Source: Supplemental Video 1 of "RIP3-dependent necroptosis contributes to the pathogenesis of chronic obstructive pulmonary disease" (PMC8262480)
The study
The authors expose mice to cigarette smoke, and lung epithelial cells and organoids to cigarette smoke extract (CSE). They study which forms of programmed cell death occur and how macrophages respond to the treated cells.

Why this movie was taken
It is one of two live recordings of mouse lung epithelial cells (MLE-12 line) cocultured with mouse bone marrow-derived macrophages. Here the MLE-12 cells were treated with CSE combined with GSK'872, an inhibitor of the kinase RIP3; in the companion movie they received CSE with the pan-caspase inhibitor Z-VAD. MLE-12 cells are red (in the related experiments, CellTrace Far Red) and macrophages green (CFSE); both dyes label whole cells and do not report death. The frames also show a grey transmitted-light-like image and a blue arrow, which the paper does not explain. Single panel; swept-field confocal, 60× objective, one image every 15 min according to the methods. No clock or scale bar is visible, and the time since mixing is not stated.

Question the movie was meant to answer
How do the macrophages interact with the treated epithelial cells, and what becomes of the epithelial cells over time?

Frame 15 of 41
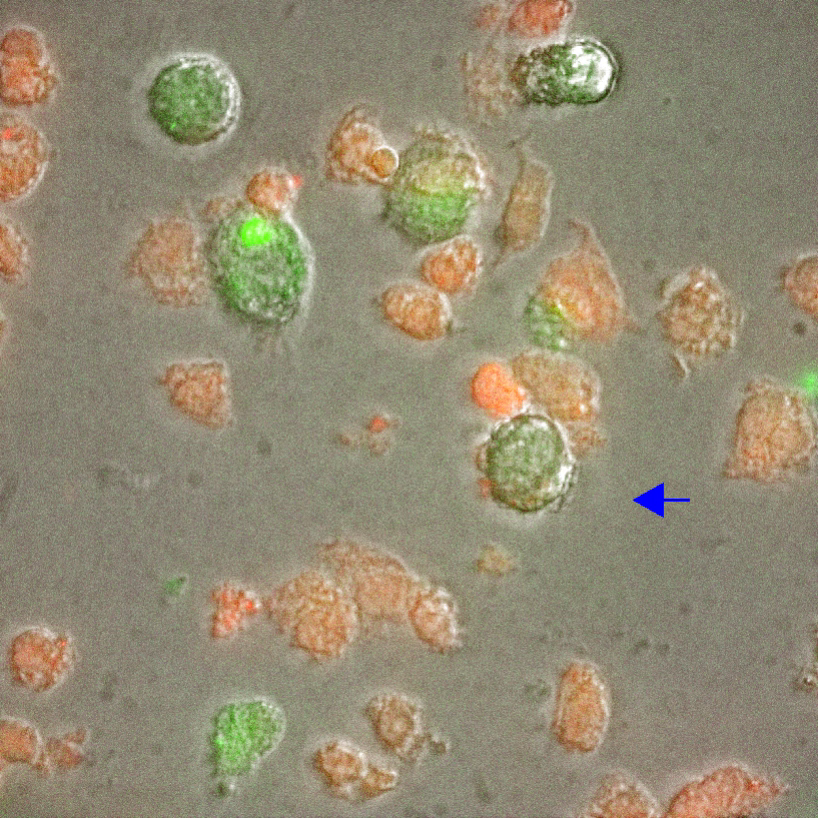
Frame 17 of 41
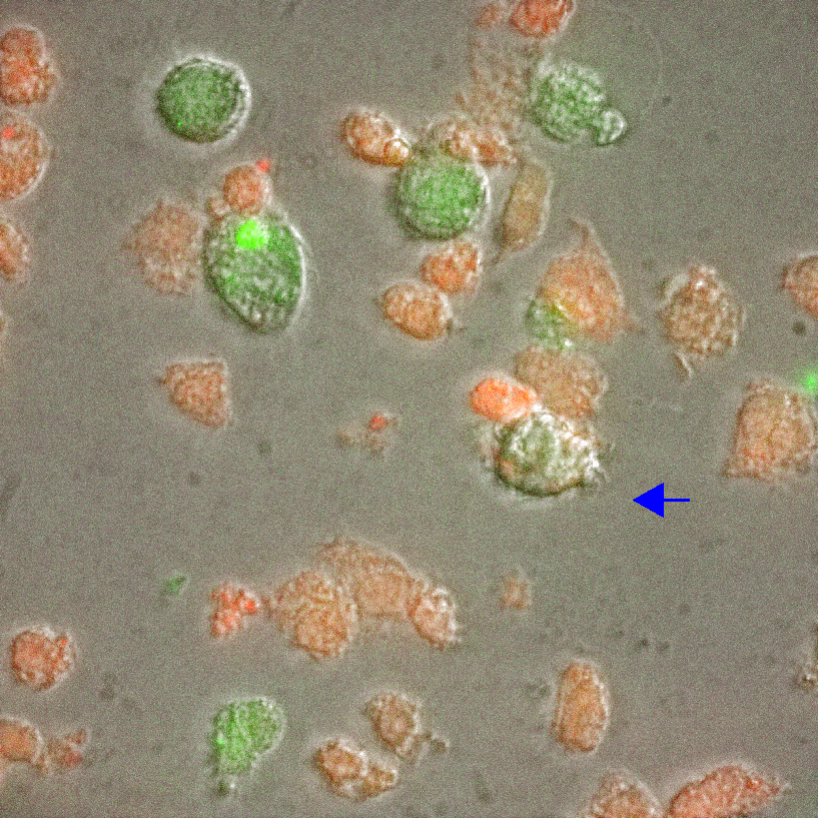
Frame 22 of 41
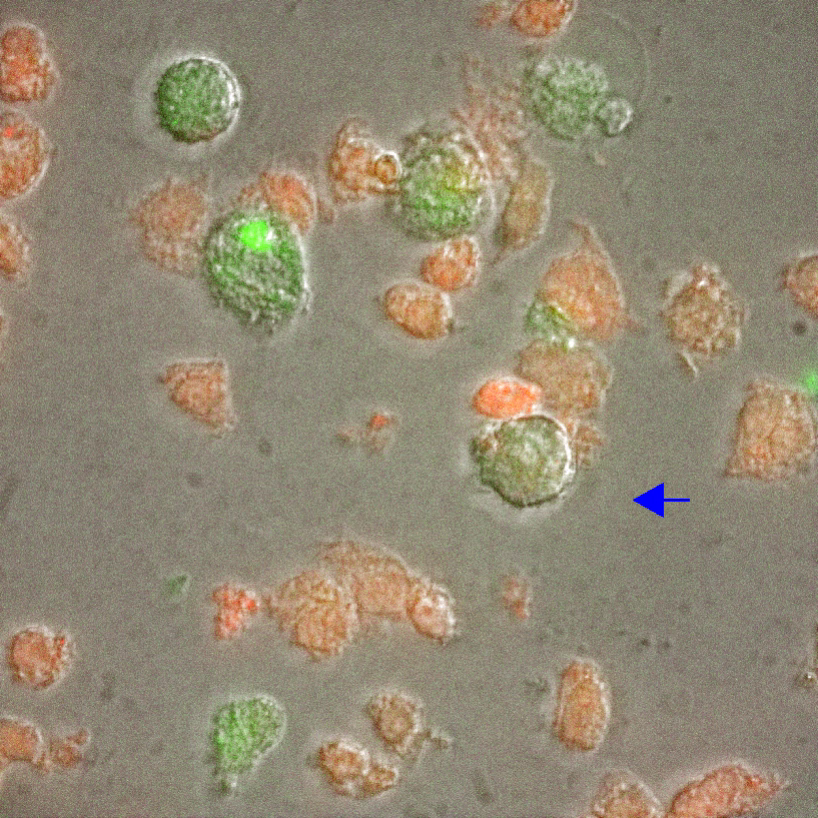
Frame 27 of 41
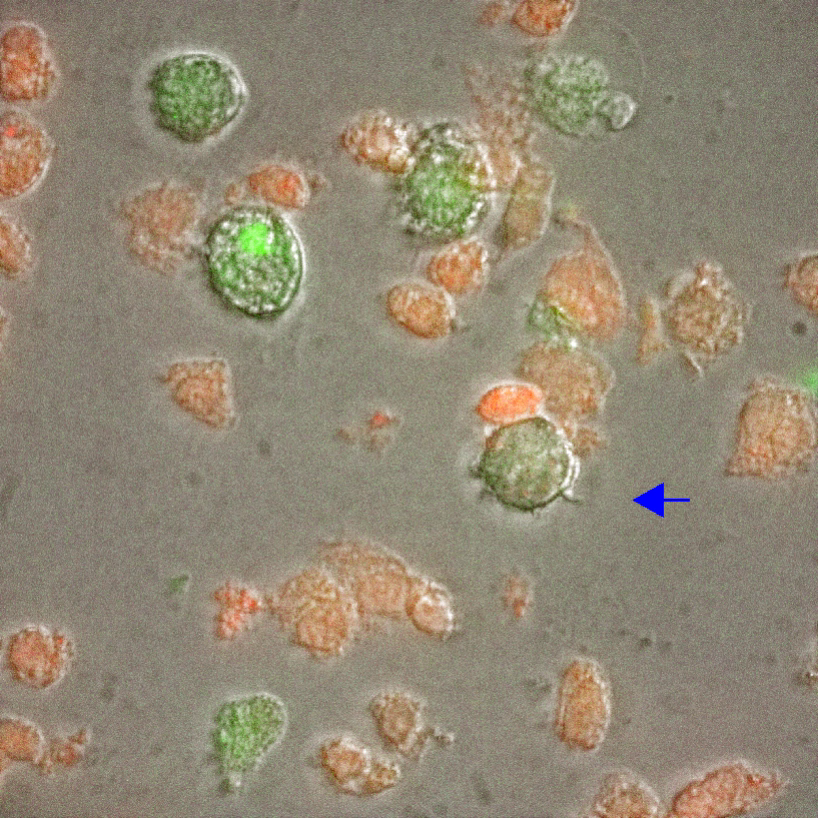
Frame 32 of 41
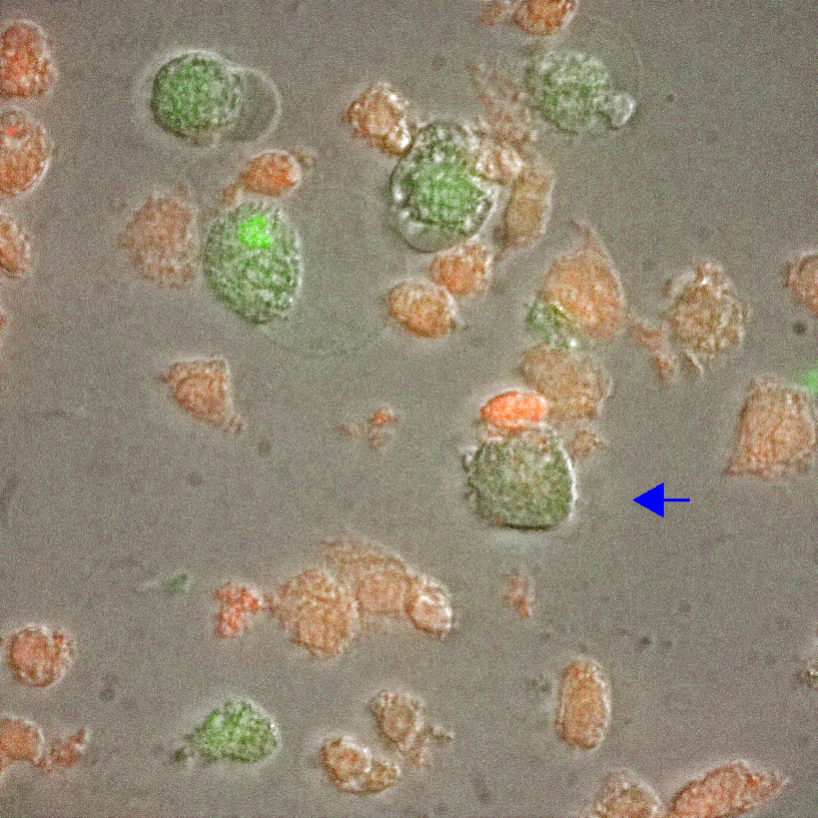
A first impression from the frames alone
The phagocytes lyse, and three of four deaths cluster late. Seen: the upper macrophage is pale and ballooned by frame 17. The large one balloons at frame 31, and the round and central ones fill and balloon at about frames 35-36. No MLE-12 cell forms such a balloon. The large macrophage swells in the same image (frame 30) in which the round macrophage first raises its bleb, and the central one blisters by frame 32. So three deaths begin within about three images after more than ten images without one. Knowledge: balloons accompany several lytic programmes, so shape does not name the route. Inference: a shared trigger (accumulated dose, medium change, light) or a signal passed between macrophages would explain the clustering better than independent failures. RIP3 inhibition was aimed at the epithelium, so phagocyte lysis is unexpected. One field and four cells allow coincidence.

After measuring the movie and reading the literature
Macrophages sent to eat dying cells burst
In one movie used to show macrophages digesting smoke-extract-treated lung cells, four of the five moving macrophages swell into clear balloons and stop moving, with dye leakage clear in two of them; the cause is untested.

The movie was made to show macrophages eating smoke-extract-treated lung cells. In this one field, four of five moving macrophages throw out a clear balloon, freeze and lose contrast: the upper one between frames 15 and 16, the large one at 30-31, the round and central ones between 30 and 36. Their motion then falls to about 3-6, while the arrow macrophage keeps moving. Green dye enters the balloon and is then lost clearly in two cells, weakly in a third, and was not tested in the fourth. Lytic death is very likely. No death dye, macrophage-only, untreated or unilluminated movie exists, so its cause and route are untested.

Two of the first reader's supporting arguments fail. The epithelial cells do not balloon, but eight of eight tested are nearly motionless for most of the movie. They were probably already dead or inert, so they are no comparison. The late clustering is weak: three onsets within two frames has a chance near 0.04 under a flat null, completion times give about 0.18, and the test was chosen after looking. A rising hazard would give late deaths without any signal. I found no jump in brightness or position near frame 30, although one inert cell pivots at frame 32.

The companion movie, with Z-VAD instead of the RIP3 inhibitor, has one clear balloon among about 13 green regions followed, one neighbour that arrests and one possible late swelling. So ballooning is not unique to RIP3 inhibition. It is commoner here, but with one field each that is only a lead.

My best account, about 55%, is cumulative stress from residual smoke products or dying-cell material plus illumination of dye-loaded cells. Both movies bleach strongly, and filmed macrophages stay round while many in the fixed 8-hour images are spread. Against it, the Z-VAD movie bleached more yet lost fewer cells, and the nearest paper found that smoke extract alone, without LPS, did not lyse human macrophages.

The source paper uses these videos to say that macrophages digest GSK'872-treated corpses more efficiently. Neither the passages read nor the two coculture figures, Figure 5 and Supplemental Figure 3, report macrophage lysis. Lytic macrophage death with smoke extract plus LPS and ballooning in pyroptosis are known. What remains is a new instance of a known event, and a caution: clearance should be scored together with phagocyte viability.

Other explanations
1. Signal between macrophages. For: three onsets within 2 frames (P about 0.04, post hoc); in video 2 the two arresting cells are neighbours. Against: P about 0.18 by completion; the lysis at frame 16 was followed by 13 images without another; the arrow cell survived. About 10%. Test (randomised times over many fields) cannot be run here.
2. Discrete external trigger near frame 30. For: the inert lower cell pivots at frame 32. Against: no background step or field shift, MLE-12 unchanged. About 5%.
3. Effect particular to CSE+GSK'872 material or carried-over inhibitor. For: 4 of 5 here against 1-3 of about 13 with Z-VAD; one-sided Fisher, calculated by hand from these counts, about 0.008 (1 of 13) to 0.05 (3 of 13). Against: one field each, non-independent cells, unequal density, carryover unstated, and ballooning occurs with Z-VAD too. About 20%.
4. Optical or focus artefact. Against: expanding outlines, arrest, and dye entry and loss in two cells, at different times in one focal plane. Under 3%.
5. Spontaneous attrition of primary macrophages. For: naive BMDMs die uninfected in PMC13716562. Against: there from 48 h, whereas this movie spans about 10 h (41 images at 15 min). About 7%.

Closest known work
Nearest: PMC10676397 (passages opened). Human macrophages given CSE plus LPS, but neither alone, undergo lytic death (LDH release) with caspase-8, caspase-3 and GSDME activation; Z-VAD alone did not block LDH release. Same: smoke extract and lytic macrophage death. Differs: direct CSE, human cells, LPS required (CSE alone did not lyse them, which speaks against simple CSE carryover), no ballooning time course, no dying epithelial meal. Left as new: only that ballooning occurs in mouse macrophages cocultured with CSE-treated epithelium, 4 of 5 in one field.
PMC9754625 (passages opened): prominent membrane ballooning of pyroptotic mouse macrophages when rupture is blocked by glycine or NINJ1 loss. Same shape; defined trigger, no smoke or efferocytosis.
PMC6796833 (passages opened): BMDMs engulf necroptotic and pyroptotic cells efficiently; no phagocyte lysis in the passages read.
PMC13716562 (passages opened): naive BMDMs become Sytox-positive from 48 h without infection; longer time scale.
PMC8718804 (passages opened): strong blue light impairs PC3 motility; a phototoxicity precedent in other cells.
PMC3386917 (not opened, search result only): macrophages release IL-1beta when engulfing dying autophagic cells.
A search for macrophage death in coculture with smoke-killed epithelium gave no match.

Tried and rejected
- Region measurements of a check and region readings of a check: boxes about 59 pixels too low (sheet label offset); repeated in a check.
- Ballooning unique to RIP3 inhibition: rejected, it occurs with Z-VAD.
- MLE-12 as a living comparison: rejected, 8 of 8 tested were near the motion floor for most of the movie.
- Field-wide jolt or brightness step at frame 30: not found.
- Visible meal size as the cause: not supported, two cells only.
- Light alone: does not predict the difference, video 2 bleached more but lost fewer cells.
- Left macrophage of video 2 quiets at about frame 30 (motion 16 to 10) without a balloon and with intact outline; not counted.
- GSK'872 toxicity in macrophages: searches gave no direct paper; a recalled lead only.

